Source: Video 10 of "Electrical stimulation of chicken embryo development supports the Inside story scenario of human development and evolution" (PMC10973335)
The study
The author places paired electrodes (500 µm apart) almost in contact with the midbrain region of living chicken embryos at about day 3 (stages HH 18-20), gives a brief electric pulse (generally 1 s), removes the electrodes and films the head by time-lapse, to see how its tissues and vessels respond mechanically.

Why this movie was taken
It goes with the experiments using the higher voltages (about 0.15-0.2 V and above; the exact value for this embryo is not given). It is a short animation made by joining two images of one embryo head, stated to be 20 min apart, so it is not a continuous recording. The file has 8 frames, and how they map onto the two time points is not stated. Unstained, greyscale light microscopy, single panel, magnification 4X; no scale bar or clock. The drawn open arrowhead points to a vein (called the cephalic vein in the text); no other structure is labelled.

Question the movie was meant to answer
Between the two time points, do the size of the brain vesicles, the position or bending of the head, or the marked vein change, and if so how?

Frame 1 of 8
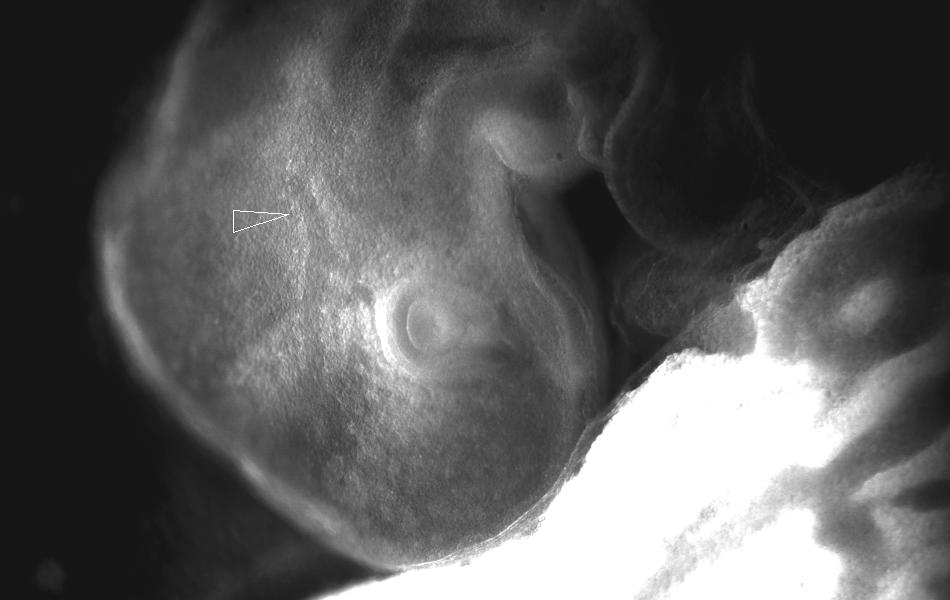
The head of a day-3 chick embryo is a set of fluid-filled brain vesicles, each walled by a pseudostratified neuroepithelium and wrapped in loose mesenchyme, vessels and a thin surface ectoderm. In other work on chick embryos, fluid pressure in the closed lumen expands the brain, and how far each wall yields depends on its own stiffness, including its actin and basement membrane (PMC7618324). The heart sends blood through the pharyngeal arch arteries, and thin-walled head veins return it, so vein calibre depends on both blood flow and surrounding tissue pressure.

The experiment asks whether a brief pulse at the midbrain upsets this balance. It could probably do so by triggering cell contraction, by making membranes leaky, or by altering the circulation.

Here the head is strongly flexed and its vesicles look inflated: the probable midbrain forms a smooth, convex dorsal outline, and the forebrain bulges beyond the eye. The optic cup surrounds a distinct lens, with a notch that is probably the choroid fissure, and the pharyngeal arches lie between the head and the probable heart region. The marked vein runs behind the eye as a shallow, grainy channel between two brighter bands of tissue. One still cannot show blood flow, nor whether the tissue has already responded to the pulse.

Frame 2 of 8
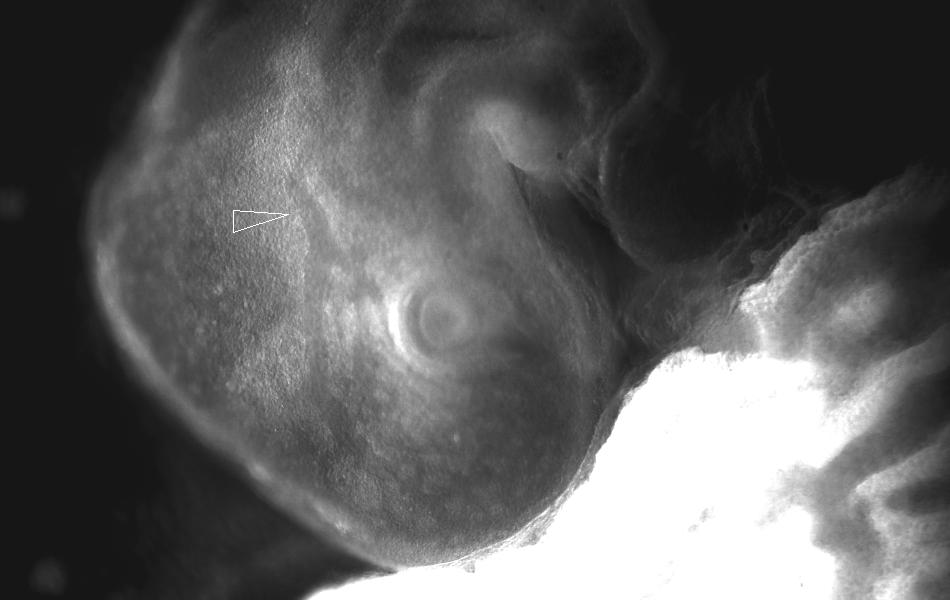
The head has bent further toward the heart and spread slightly, while the adjacent bright tissue stays put, so this is not whole-field drift. A longer recording of what appears to be the same embryo (Supplementary Video 8) passes through the first still's state and then this one, so this is very probably the later image.

The forebrain, eye and face have swung together toward the heart, turning by about 2.4° in the plane of the head, while the hindbrain turns by only about half a degree or less. That difference makes this added flexion and not only a shift of the whole embryo. The midbrain's dorsal outline has moved the opposite way, outward, so landmarks across the head lie about 4% further apart. Rotation alone cannot separate them, so modest vesicle dilation is the likeliest reading, although one view cannot measure volume.

The space in front of the heart narrows from both sides, because the probable heart outline also lies closer to the face; a fuller heart or another beat phase could do this. The marked vein is a smoother channel, about 15% wider than before, probably from venous filling or tissue stretch. Without an unstimulated control, the pulse cannot be established as the cause.

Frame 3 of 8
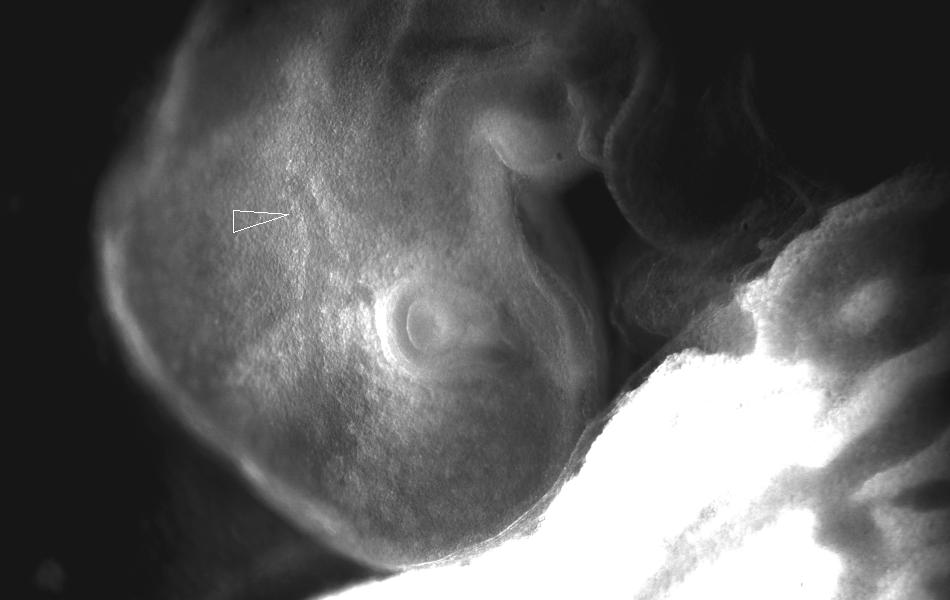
The head is back in exactly the configuration of the first still, so the animation is most likely alternating its two images rather than showing a recovery. The forebrain, eye and face lie further from the heart again, and the dorsal midbrain outline is slightly further in.

The return helps to separate bending from rolling. A second, fainter contour, probably the opposite side of the face, projects beyond the near facial margin here and still does so in the other state. Both sides shift in the same direction by similar amounts, and the distance between them changes by only about a tenth. The face therefore swings mainly as a unit, as in flexion; a head simply rolling about its long axis would slide one side over the other. The small change in spacing leaves room for a slight roll as well.

The marked vein is again a narrower, grainier channel, although both of its borders can be followed. Its width in the other state could reflect greater filling, or stretching by the surrounding tissue.

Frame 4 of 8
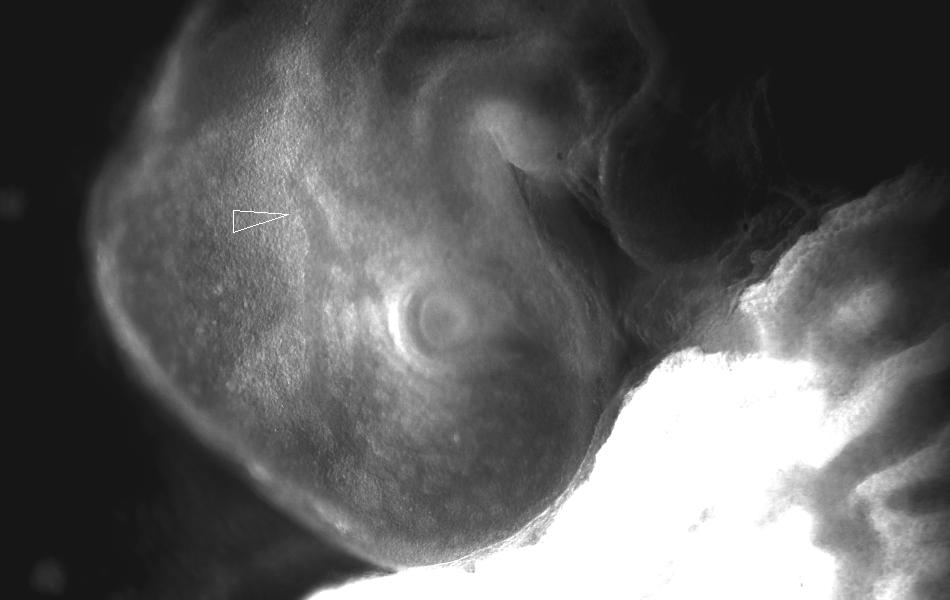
The head is back in the state of the second still, so the animation almost certainly alternates two images. This repeat is not a second contraction or a new vascular response.

What the comparison adds is where the head moved. The forebrain pole keeps nearly the same outline against the bright tissue, but it is not anchored: its surface texture slides along that outline about as far as the eye moves, and its facial side advances over the bright tissue. The nearby pharyngeal arch moves about half as far, toward the hindbrain, while the midbrain bulges outward. Uniform swelling of all the vesicles would not produce this pattern. It fits the front of the head pivoting about the midbrain region toward the heart, with some dilation added. In other work on chick embryos, positive lumen pressure is required for brain expansion as the midbrain and forebrain bend (PMC7618324), so pressure is a plausible link between the two.

The marked vein again shows a smooth, wider channel, as expected from greater filling or from stretch of its surroundings. The altered outlines in the probable heart region may partly reflect a different beat phase, so they are weak evidence of changed circulation.

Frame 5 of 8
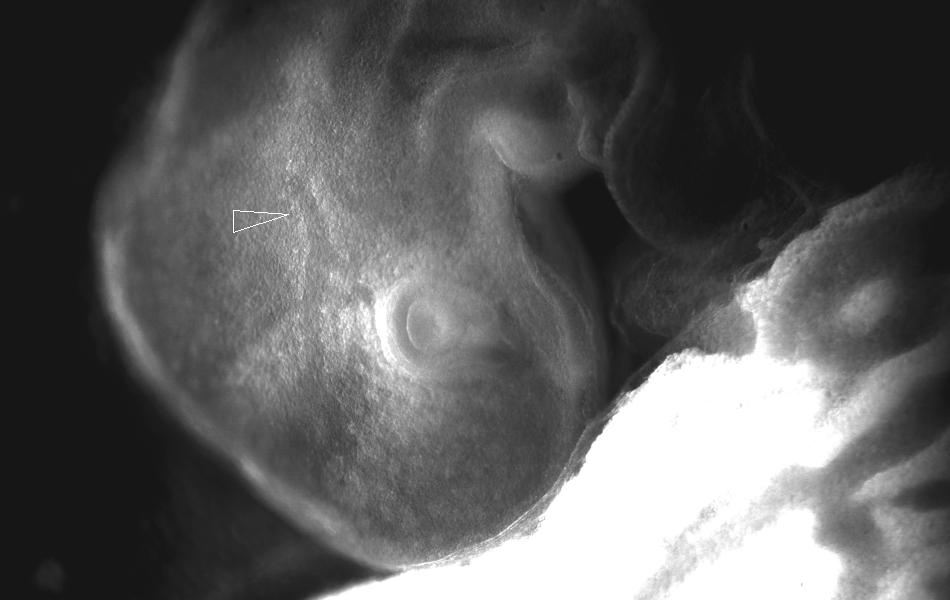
The head is back in the configuration of the first still, as expected if the animation alternates two images, so this is not relaxation or recovery.

The repeat helps weigh rotation against swelling. Here the midbrain's dorsal outline lies further in and the face further back, so the head spans less from dorsal to facial side. A rigid rotation in the plane of view would leave that span unchanged, and sliding of the whole head would shift both edges the same way. The larger span in the other state therefore supports some vesicle dilation, or flattening of the head toward the viewer. The lens is a poor gauge of turning: here one edge is crisp and the rest merges into bright tissue, while in the other state its whole rim is soft, and a change of focal depth could explain that.

The marked vein is again narrower and grainier. Calling the change dilation or venous widening assumes that this is the earlier image. The file does not say so, but the longer recording of what appears to be the same embryo passes through the two states in that order.

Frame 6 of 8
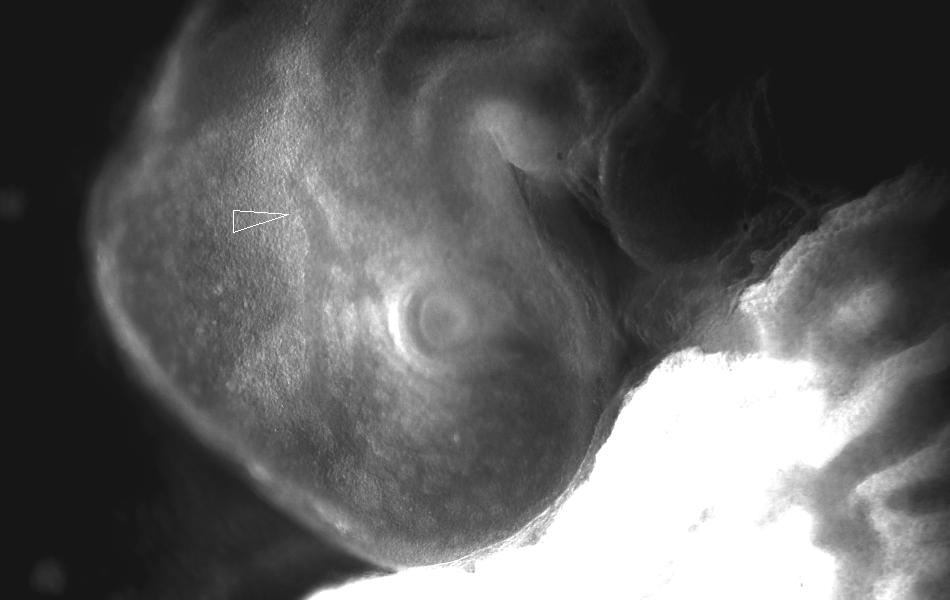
The head is again in the configuration of the second still, so this is the same displacement shown once more and not a new response.

The useful comparison is between landmarks. The eye lies closer to the face and the midbrain outline slightly further out, while tissue beside the vein's midbrain border hardly moves, so the projected distances from vein to eye and from vein to dorsal outline both increase. The increase is steep just behind the eye, where displacement rises from almost nothing at the vein to nearly the eye's full movement, a local stretch of roughly a tenth. Spreading of the mesenchyme and ectoderm over an expanding or bending brain would produce this. A rigid roll is a weaker explanation, because it should move tissue nearest the viewer furthest, yet the forebrain and both facial margins near the head's edges move about as far as the eye.

The vein again looks like a smooth trough, probably fuller or pulled wider by the same stretch. Softer lens detail suggests the eye also changed depth or focus. Vesicle volume cannot be read from this single view, so the bending is firmer than the amount of dilation.

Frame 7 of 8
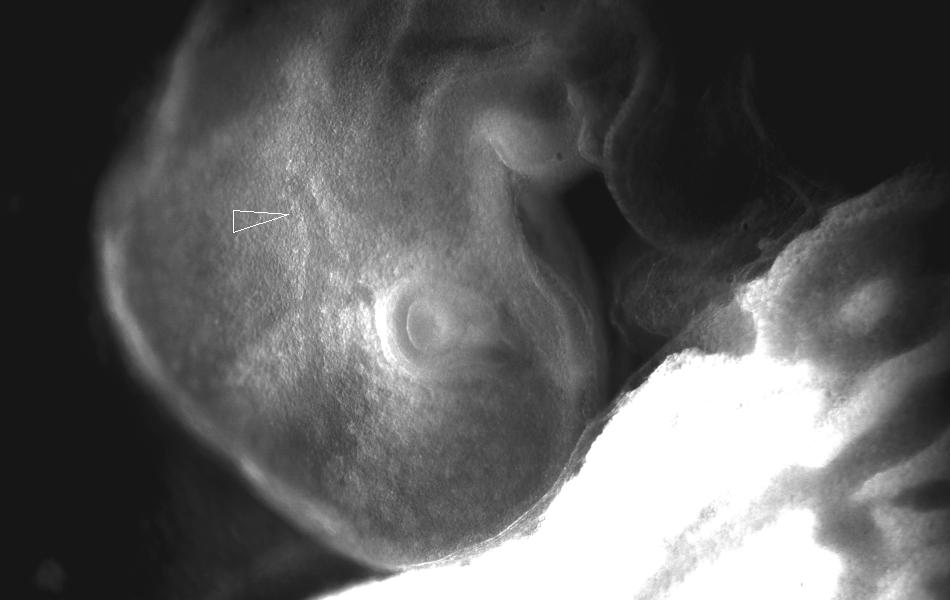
The head is back in the first still's configuration, so nothing new has happened, and this is neither relaxation of the tissue nor emptying of the vein.

The repeat shows how far depth can be read. The surface texture beside the eye and the lens edge are crisp here while the midbrain side is softer; in the other still, the midbrain side is more finely resolved and the lens is blurred. A slight tilt of the head or a midbrain bulging toward the viewer would produce these opposite changes, but so would moving the focal plane across a curved head. They are compatible with dilation or a slight roll and prove neither.

For the marked vein, the tissue at the arrowhead is sharp here and the channel is already present, but about 15% narrower than in the other still. Blur does not explain that difference, because softening this image makes the channel look no wider. Real widening is therefore more plausible, probably from fuller venous filling or the surrounding tissue pulling on its thin wall, although tilt and changed shading could still contribute.

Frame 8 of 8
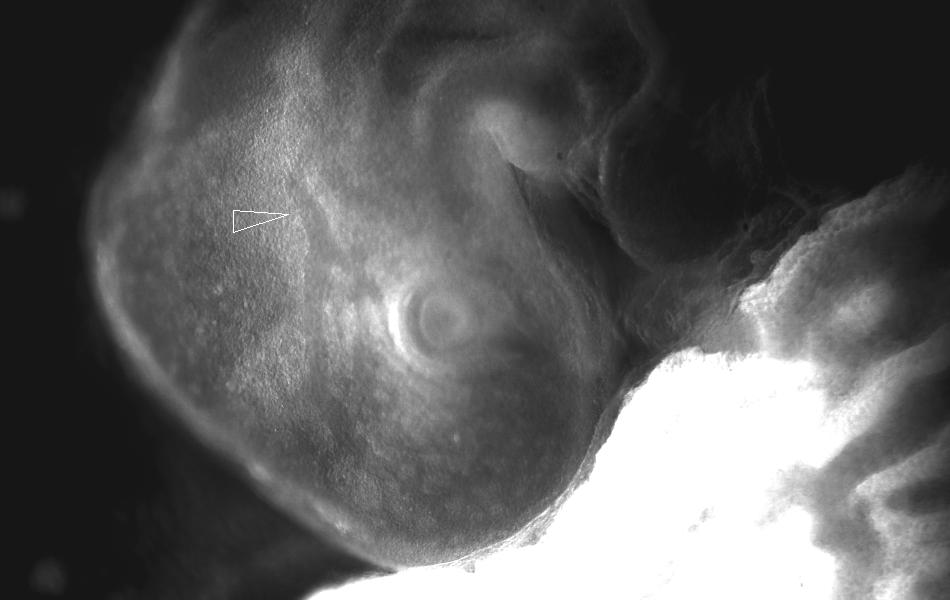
The embryo is again in the second still's state, so the animation ends without a new response. Only one displacement separates its two images.

Added flexion is the best-supported change: forebrain, eye and face swing together toward the heart, while the hindbrain hardly turns. The midbrain's outward bulge and the wider head favour modest dilation, though volume cannot be measured here, and there is no sign of overall vesicle collapse. The marked vein again forms a smooth trough whose eye-side edge lies slightly further from the arrowhead, which favours real widening over better focus alone.

In the longer recording of what appears to be the same embryo, bending and spreading build up gradually between these two states. In chick embryos of this age head muscle is still immature, and a slow, sustained shift of this kind would more probably come from altered fluid or blood pressure, non-muscle actomyosin or passive settling than from a twitch. Dilation together with a wider vein points toward pressure, and the author's caption for that recording ties such changes to raised heart tone, but neither blood flow nor pressure is shown here. Without an unstimulated control, the pulse cannot be assigned as the cause.

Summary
The day-3 chick head is a chain of fluid-filled brain vesicles. In other work on chick embryos, lumen pressure expands the brain and wall stiffness decides how far each part yields (PMC7618324), while thin-walled veins widen or narrow with blood flow and tissue pressure. This movie alternates two still images stated to be 20 min apart: frames 1, 3, 5 and 7 show one state, and frames 2, 4, 6 and 8 the other. It therefore records one displacement, with no visible time course or recovery. Supplementary Video 8 appears to show the same embryo and passes gradually from the first state to the second, which supports that order; if it was sampled evenly, the interval is nearer 10 min than 20.

From the first state to the second, the forebrain, eye and both sides of the face swing together toward the heart, turning about 2.4°, while the hindbrain turns about half a degree or less. The midbrain outline moves outward, head landmarks lie about 4% further apart, and the marked vein's channel becomes smoother and about 15% wider. Together these changes best fit added head flexion with modest vesicle dilation and venous widening. Altered fluid or blood pressure, contraction and passive settling remain possible drivers.

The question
The movie answers this largely. Head position and bending change clearly: comparing frames 1, 3, 5 and 7 with 2, 4, 6 and 8, the front of the head rotates toward the heart relative to the hindbrain, and the two facial margins move together, so flexion fits better than rolling, although a slight roll may be added. The marked vein probably widens; blur does not explain it, though tilt or shading could contribute. The vesicles probably dilate, because the midbrain moves outward while the face advances, but one view cannot measure volume; no collapse is seen. Without an unstimulated control the movie cannot attribute any change to the pulse, and the author's caption for Video 19 reports that unstimulated heads can also move after handling.

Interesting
First, the head bends and spreads together, and the two rise in step in the longer recording. A row of vesicles filling under one pressure could bend as it expands, so both may share one cause. Confidence is moderate; lumen pressure recording with 3D imaging in sham and pulsed embryos would test it.

Second, the stretch is concentrated between the marked vein and the eye, where tissue lengthens by roughly a tenth while the midbrain border of the vein hardly moves. The vein may lie in a compliant seam that is pulled open as well as filled. Confidence is low to moderate; labelled endothelium and optical coherence tomography could separate widening, wall bending and filling, with Doppler measuring flow.

Third, the probable heart outline lies closer to the face in the second state, and the thin membranes beside it look more strand-like. A fuller heart would fit venous widening, but heartbeat phase could explain the outline and the advancing face could slacken the membranes. Confidence is low; fast imaging matched for heartbeat phase would help.

